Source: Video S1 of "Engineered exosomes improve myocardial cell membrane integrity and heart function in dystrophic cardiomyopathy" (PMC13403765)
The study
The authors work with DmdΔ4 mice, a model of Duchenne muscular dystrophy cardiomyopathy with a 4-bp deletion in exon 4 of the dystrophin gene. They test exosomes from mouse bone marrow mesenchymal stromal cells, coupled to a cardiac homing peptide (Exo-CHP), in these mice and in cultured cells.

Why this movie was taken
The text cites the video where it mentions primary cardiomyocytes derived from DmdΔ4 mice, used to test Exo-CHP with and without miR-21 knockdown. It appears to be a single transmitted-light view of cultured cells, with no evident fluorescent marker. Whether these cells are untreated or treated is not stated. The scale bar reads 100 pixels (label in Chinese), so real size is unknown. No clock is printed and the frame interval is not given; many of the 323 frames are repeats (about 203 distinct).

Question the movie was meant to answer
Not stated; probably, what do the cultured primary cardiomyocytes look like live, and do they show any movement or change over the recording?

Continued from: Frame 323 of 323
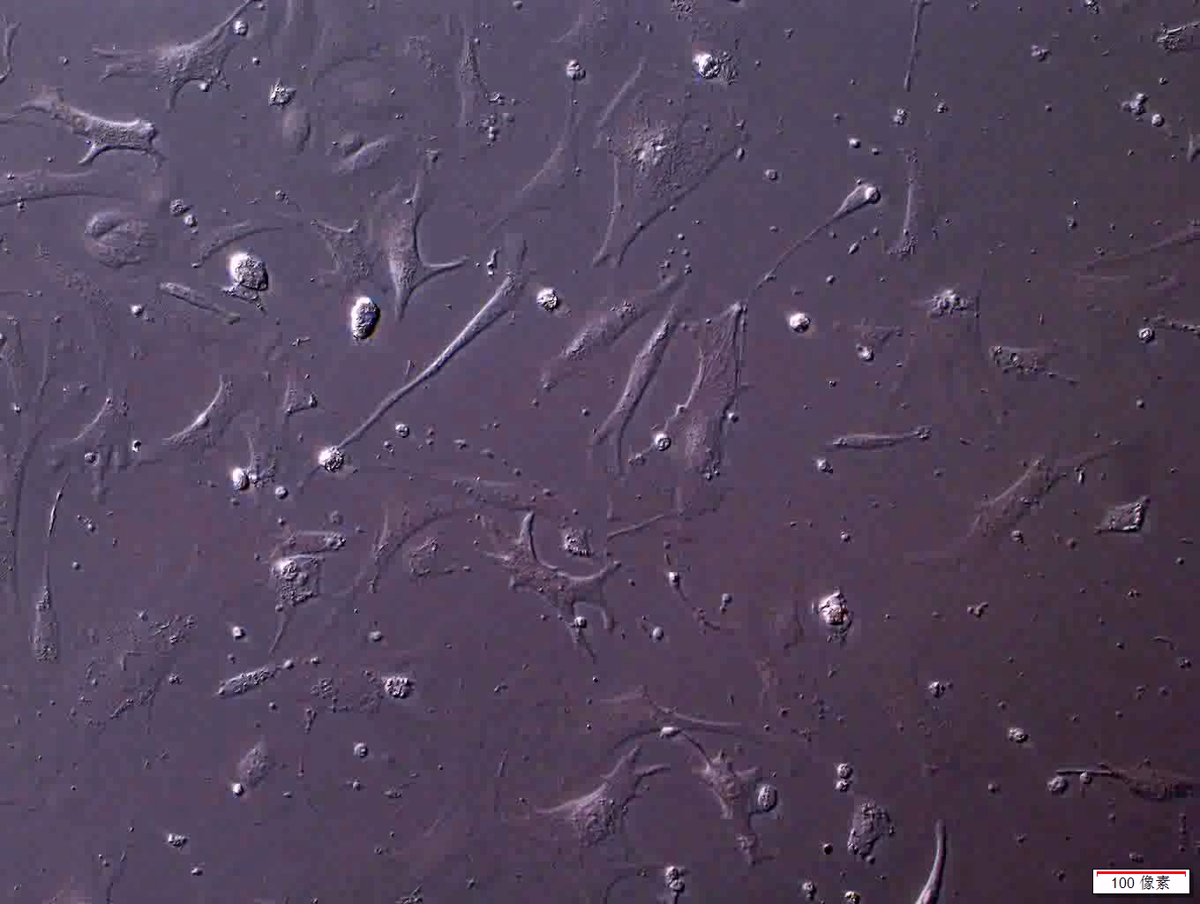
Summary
A few cells in this culture beat spontaneously, each at its own pace, while most spread cells stay still. In a cardiomyocyte, calcium activates the sarcomeres, the cell shortens, and calcium removal lets it relax; dystrophin would help the membrane bear that strain. The blunt-ended granular cell shortens about forty times, at irregular intervals of three to twenty-one frames, with pauses near frames 43–57 and 175–194. The star-shaped cell beside the oval refractile cell is silent until frame 36, then twitches mostly every nine to thirteen frames. The central star-shaped cell moves about every three frames and a curved spindle at the field edge about every four; a fan-shaped cell and the broad cell with the skirt give weaker or rarer jerks. Movements are only about a pixel and usually last one or two frames. No cell crawls, newly rounds up or detaches. Lamellae and the teardrop-shaped cell's thread fade and return in place with compression, so they did not retract. Real time, and therefore beats per minute, is unknown.

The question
The movie answers it largely. The live culture is sparse, with individually shaped adherent cells, limited contacts and rounded refractile bodies (frames 1 and 120). It does move: at least four cells shorten and relax repeatedly, which very probably identifies them as cardiomyocytes, clearest at frames 227 and 233 (granular cell) and 55, 127 and 283 (star-shaped cell beside the oval one). The long spindle-shaped, polygonal and large rounded cells do not beat detectably. Twitches near the three-frame rhythm are coarsely sampled, so their true rate may be higher, and compression may hide weaker ones. The paper's other recording, apparently a different field, also contains briefly twitching cells, but neither recording's treatment is stated. The movie cannot show any effect of dystrophin loss, Exo-CHP or miR-21.

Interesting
1. The beating cells ignore one another. The timing of the granular cell, the two star-shaped cells and the spindle shows essentially no correlation over frames 1–323, and the granular cell has bursts and pauses. Isolated mouse heart cells in other work also beat at widely different intervals (PMC8178324), so irregularity here need not come from dystrophin loss. Confidence in the independence is high. Calcium imaging with wild-type cells, pacing and gap-junction staining would test the cause.

2. The bowed edges of both beating star-shaped cells flatten slightly at each twitch and spring back, while their arm tips hold. Contraction probably raises tension along an edge strung between adhesions, though thickening of the body is an alternative. The motion is clear; the mechanism is a guess. Traction-force microscopy, paxillin labelling and blebbistatin would test it, with wild-type cells to look for a dystrophin contribution.

3. Small bodies drift by about two to more than ten pixels between frames 1 and 323, more often in one direction than the other, while spread cells and large refractile cells stay fixed. They are probably loose debris or cell fragments carried by slight flow and thermal motion. Many still, flat cells also remain unidentified and may be fibroblasts. Gentle washing, annexin V with propidium iodide, and troponin T with vimentin staining would sort debris, dying cells, myocytes and fibroblasts.

